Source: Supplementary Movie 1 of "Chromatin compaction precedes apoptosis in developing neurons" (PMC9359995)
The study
The authors grow primary cortical neurons from newborn mice, film their nuclei live by spinning disk confocal microscopy, and compare chromatin structure and nuclear size in neurons with different fates, with or without drugs such as staurosporine, which induces apoptosis.

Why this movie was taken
It is the control example, one neuron at day 8 in culture without staurosporine. A virus makes neurons express H2B::mCherry, a fluorescently tagged histone that marks chromatin; it is shown in greyscale, brighter where the signal is denser. Single panel. Images were taken every 10 min; the printed clock runs from -30 to 380 min, with a 30 min baseline before the treatment period used in the experiments. Seven planes 2 µm apart were recorded per time point and projected into one image for analysis; the movie is probably such a projection. Scale bar 10 µm.

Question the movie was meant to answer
How do the chromatin pattern and the size and shape of the nucleus behave over about 7 h under control conditions?

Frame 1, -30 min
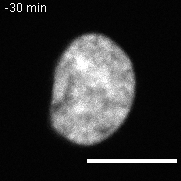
This is the interphase nucleus of a young mouse cortical neuron, a cell type that has normally left the cell cycle and keeps its chromatin open for transcription while it matures. H2B::mCherry is built into nucleosomes, so its brightness reports local DNA packing. In mouse cells generally, pericentromeric repeats from several chromosomes cluster into dense heterochromatic chromocenters, looser euchromatin fills much of the rest, and nucleoli exclude most histone. The lamina and attached chromatin resist deformation, while cytoskeletal forces and osmotic balance help set nuclear size and shape. Staurosporine-induced apoptosis would be expected to shrink the nucleus and collapse its chromatin; this untreated neuron shows how much these features drift on their own.

At the start of baseline the nucleus looks healthy: a smooth-edged oval about 12 by 9 µm, with chromatin filling it to the border and no fragments or uniformly condensed masses. A few diffuse dense patches, probably chromocenters or overlapping heterochromatin, grade into intermediate signal, and the weaker pockets between them may be nucleoli or chromatin-poor space. A chromatin-poor groove runs inward from one flattened side, probably an infolding of the nuclear envelope, although a projection cannot separate a fold from an internal channel.

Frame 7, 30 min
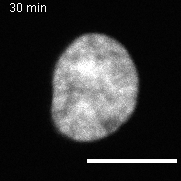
The neuron keeps its nucleus at nearly constant projected size while turning its contents gently, as a living interphase nucleus might under shifting cytoskeletal forces. The weak notch where the groove meets the flattened side, the faint pocket on the opposite lower flank and the upper dense mass all swing the same way, roughly 10 degrees counterclockwise as viewed, mostly between -10 and 20 min. That the three move together suggests a small nuclear rotation rather than separate chromatin domains drifting. The outline becomes slightly rounder: the long axis shortens by a few percent and the width grows about as much, so this looks like reshaping rather than shrinkage, though volume cannot be read from a projection.

The upper dense patches also blend into a broader mass, probably through slow chromatin movement or changing overlap in depth. The groove's contrast weakens at the flattened side, while a chromatin-poor band persists across the middle. The lower-flank pocket becomes clearer, and the border beside it flattens from about 20 min. That pairing suggests the envelope is being pressed inward, perhaps by cytoskeleton or a perinuclear organelle; slight nuclear tilt could also explain it. Chromatin shows no apoptotic-like collapse.

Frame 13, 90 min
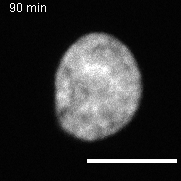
The neuron holds its nucleus at essentially the same projected size, still about 12 by 9.5 µm, while its envelope and chromatin keep shifting locally. The chromatin-poor pocket on the lower flank fades within about 20 min and that border fills out, so whatever made it was reversible. This fits a passing external push or a small tilt of the nucleus better than a nucleolus settling there.

On the opposite, flattened side, the nucleus again shows the dense strip, chromatin-poor gap and notch that formed the groove at the start of baseline. They had lost contrast by 30 min; from 40 min the strip stands out and the notch darkens, and both last through 90 min. Their return at the same place suggests one lasting structure whose visibility varies with tilt or overlap in depth: probably peripheral heterochromatin beside an envelope fold, though a nucleolus near the border is possible. The upper dense mass persists but changes outline, as expected if chromatin domains move slowly while their overlap in depth varies. None of this adds up to progressive condensation or shrinkage.

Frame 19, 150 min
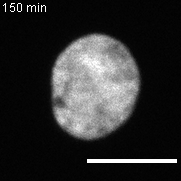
The neuron swings its nuclear contents by about 20 degrees clockwise as viewed in the 20 min after 130 min, ending a quieter stretch in which they had crept a few degrees the other way. The chromatin-poor notch slides about 1.5 µm along the flattened side, and the dense peripheral patch beside it, the upper dense mass and the weak zone under the upper border all swing in the same sense. Such coordinated movement suggests a nuclear rotation, perhaps driven by microtubule motors pulling on the envelope; in migrating mouse cerebellar neurons, nuclei rotate less when the motor-binding linker Nesprin-2 is lost (PMC11310688). The outline hardly turns and stays about 12 by 10 µm, so the contents probably rotate with the lamina inside a shape imposed from outside, although regional chromatin flow could contribute.

The notch has lasted through the hour and is now darker and more compact, joined to a narrow weak band along the inner side of the patch. Its persistence favours a real structure over passing overlap, an envelope fold or perhaps a nucleolus near the border. The dense regions stay diffuse: chromatin is being rearranged without the collapse or shrinkage expected in apoptosis.

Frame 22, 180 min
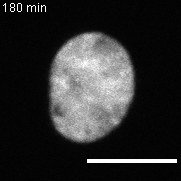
The neuron appears to turn its nuclear contents again, now counterclockwise as viewed, reversing part of the clockwise swing at 130 to 150 min. The dark notch slides about 1 µm along the flattened side, while the chromatin-poor areas near the upper border and on the lower flank shift by similar angles, roughly 10 to 15 degrees. The upper dense mass levels out too. Most of this falls between 170 and 180 min. Reversal suggests a wobble under changing cytoskeletal forces, probably from microtubule motors, rather than steady spinning. The peripheral patch follows less closely, so local chromatin movement or tilt probably contributes.

In the same 10 min the nucleus narrows to about 9.5 µm, lengthens slightly and straightens along its lower flank. Its projected area barely changes, which favours squeezing or tilting over volume loss. The notch blurs at 170 min and sharpens again, sometimes with a thin chromatin rim outside it, so a border nucleolus remains as plausible as a fold. Chromatin stays diffuse, without apoptotic condensation.

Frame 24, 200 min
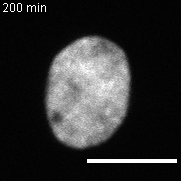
The neuron keeps its nucleus at nearly the same projected size, about 12.5 by 9.5 µm, while the envelope changes shape. Between 190 and 200 min the upper flank above the formerly flattened side straightens and a blunt shoulder forms at the opposite upper edge, while the formerly flattened side bows gently outward. Cytoskeletal pressure that has shifted around the nucleus could do this, as could a slight tilt. The whole nucleus also moves about 0.7 µm, through cell movement or stage drift.

The chromatin-poor notch is now a compact round pocket about 1 µm wide, with a rim of chromatin outside it, and it persists as the border beside it bows outward. That favours a nucleolus or another chromatin-poor body over a simple sideways fold, although a fold from above or below is still possible. The counterclockwise turn does not continue coherently: the pocket advances slightly while the upper dense mass tilts the other way. The peripheral dense patch spreads and loses contrast, consistent with local chromatin movement or changing overlap in depth, not progressive condensation.

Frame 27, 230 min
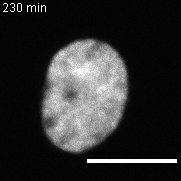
The neuron rocks its nuclear contents back and forth: they turn about 10 degrees clockwise as viewed between 210 and 220 min, then nearly as far back by 230 min. The old border pocket climbs along the side and drops again, which is how a nucleus would behave if opposing cytoskeletal forces, perhaps from microtubule motors, tug at it without a lasting winner. From 220 min the pocket also lies closer to the edge with less chromatin outside it, so it could still be a fold as well as a nucleolus.

The nucleus is also pressed or tilted into a less even shape without size loss, reaching about 13 by 9.5 µm. The side that had bowed outward now has a shallow indentation with weak chromatin signal along its edge. It is nearly straight at 220 min and becomes clear at 230 min, while the opposite lower flank flattens. Shifting cytoskeletal or organelle pressure on a compliant envelope would explain this. Just inward of the indentation, a chromatin-poor area that was faint until 220 min becomes a compact dark pocket within 10 min. It could be a nucleolus or an envelope fold; the abruptness suggests tilt or less overlap in depth rather than a newly built body. The rest of the chromatin stays diffuse and widespread, unlike apoptotic collapse.

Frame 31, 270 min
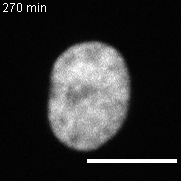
The neuron's nucleus appears to roll or tilt between 260 and 270 min, after half an hour of gentler remodelling. Several features change together in those 10 min: the round border pocket fades to a faint spot slightly farther from the edge, the inner pocket becomes a broad, irregular chromatin-poor band, and the upper dense mass spreads. An out-of-plane turn would bring chromatin over the border pocket and reveal the band from a new angle, a simpler explanation than several structures being remade at once. Regional chromatin flow could contribute.

The side indentation, sharp at 240 min, largely fills out by 260 min, so that deformation was again reversible. From 240 to 260 min the border pocket was round and rimmed by chromatin, so its opening at 230 min was transient and should not count against a nucleolus; a fold remains possible.

The projected nucleus, about 12 by 9 µm, is slightly smaller, which tilt could explain. Its chromatin remains diffuse, without apoptotic collapse.

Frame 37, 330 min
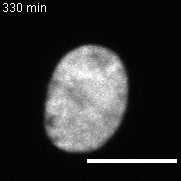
The neuron seems to roll its nucleus out of plane a second time, between 300 and 310 min. The chromatin pattern changes abruptly in those 10 min, and no single turn within the image plane accounts for it. The upper dense mass goes from slightly rising to sloping down and the inner chromatin-poor band swings with it, yet features in the lower half do not follow by the same angle. Tilt therefore explains the step better than flat rotation, although regional chromatin flow could contribute.

The roll appears partly to undo the one at 270 min. A dense patch with a dark spot below it returns on the formerly flattened side, close to where the patch and border pocket sat until 260 min, and a pocket darkens again beneath the upper border. This is probably the old border pocket coming back into profile, which would mean it had been hidden rather than lost, but its identity is uncertain because it was barely traceable from 280 to 300 min.

The outline leans over more gradually, by about 10 degrees between 280 and 320 min, so cytoskeletal forces probably reorient the whole nucleus as well as tilting it. Its projected size is about 12 by 9 µm, a few percent smaller by 300 min than at 270 min and steady from there; chromatin remains diffuse, without apoptotic collapse.

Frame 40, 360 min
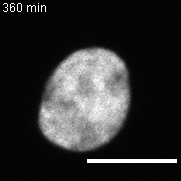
The neuron now makes its largest coherent nuclear rotation so far: the chromatin turns about 40 degrees clockwise as viewed, mostly by 350 min, then slows. Pockets at three sites turn together: the one beneath the upper border slides down the opposite shoulder, the spot on the formerly flattened side climbs, and the one on the lower flank moves toward the bottom. The upper dense mass follows, so drift of a single domain cannot explain this.

The outline leans over less than its contents turn. Probably the lamina and its attached chromatin rotate together, pulled by microtubule motors through envelope linkers as in other cell types, while surrounding cytoskeleton imposes the oval shape. The climbing spot broadens into a weak zone beside a shallow indentation at 350 min that mostly fills out by 360 min. Changing pocket shapes suggest added tilt or local chromatin movement.

Projected size stays near 12 by 9.5 µm and chromatin remains diffuse, so even vigorous turning occurs without apoptotic collapse.

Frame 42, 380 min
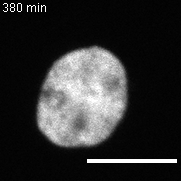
The neuron's nuclear rotation slows while its contents seem to roll out of plane. Pockets on the shoulder, lower half and inner left advance only about another 10 degrees clockwise. By 370 min the broad weak zone at the bottom edge becomes a compact dark pocket over 1 µm farther inward, with chromatin now filling the space outside it. The shoulder pocket also moves slightly inward, while the upper central weak area moves toward the top border. A tilt explains these shifts more simply than separate chromatin movements. The lower pocket's compactness away from the edge favours a nucleolus or similar body over a sideways fold, without proving it.

The lower border flattens as the upper edge becomes blunter, so the envelope still yields locally. Projected size is about 12 by 9.5 µm, within a few percent of its value at 360 min and at the start. The contrast between dense and weak chromatin is also no higher than at the start of the movie, although the pockets stand out. Over roughly 7 h, this control neuron keeps its chromatin diffuse and its nucleus intact despite repeated turning and reshaping, with no apoptotic collapse.

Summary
This cortical neuron keeps an intact interphase nucleus, with H2B::mCherry-marked chromatin spread to the border throughout, while the nucleus is turned and locally deformed. The lamina and attached chromatin probably bear these loads, with cytoskeleton and motors supplying the force, though neither is labelled. Until 130 min the neuron reshapes its nucleus gently, its contents creep counterclockwise with pauses, and a flank flattening reverses. The contents then swing about 20 degrees clockwise by 150 min, turn back 10 to 15 degrees, mostly between 170 and 180 min, and rock about 10 degrees clockwise and back between 210 and 230 min. The envelope indents at 230 min and largely recovers by 260 min. A probable out-of-plane roll follows at 260 to 270 min and is partly undone by another at 300 to 310 min, while the outline slowly leans over. The largest rotation, about 40 to 45 degrees clockwise, comes mostly between 330 and 350 min and slows toward 380 min, with further tilt. The nucleus also ends about 1.5 µm from where it began, through cell movement or stage drift. Nothing resembles apoptotic collapse.

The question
For this one neuron, partly to clearly. Nuclear size is stable: the projected oval stays about 12 to 13 by 9 to 10 µm, its area varying by about 8 percent between a high at 220 min and a low at 300 min and ending close to its starting value. Shape varies reversibly, from flat-sided to rounder (150 min), elongated (200 to 230 min) and leaning (330 and 380 min). Chromatin remains diffuse: dense patches and weak pockets rearrange, but their overall contrast ends where it began. In the study's neuron that dies spontaneously and in one of its staurosporine-treated neurons, by comparison, that contrast rises before final nuclear collapse. Rotation and tilt probably explain much of the rearrangement here, so local reorganisation cannot be measured cleanly. A projection does not give volume, and one neuron cannot define control variation or show a drug effect.

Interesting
First, the neuron rotates its nuclear contents in bursts of 10 to 20 degrees per 10 min and reverses direction. Pockets at separate sites turn together, clearest at 130 to 150 and 330 to 350 min, so I am fairly confident of rotation; motor pulling through envelope linkers is a guess, though loss of Nesprin-2 reduces nuclear rotation in migrating cerebellar neurons (PMC11310688). Tracking landmarks in 3D while inhibiting dynein or kinesin-1, or disrupting linkers, would test it.

Second, chromatin-poor pockets about 1 µm wide persist for many frames, then fade or reappear. The one at the flattened side can be followed, with weaker spells, from the first groove to 260 min, and probably returns at 310 min; a compact one lies well inside the border at 380 min. Nucleoli carried by rotation seem likely for some, envelope folds for others; confidence is moderate to low. Co-imaging a nucleolar protein and a lamina marker would separate them.

Third, the dense chromatin stays in blurred patches, whereas mouse neurons often show compact chromocenters. This could reflect immaturity, the tagged histone's distribution, or simply projection and limited resolution, which I consider most likely. Comparing single planes with a DNA dye and major satellite labelling, across days in culture, would decide.

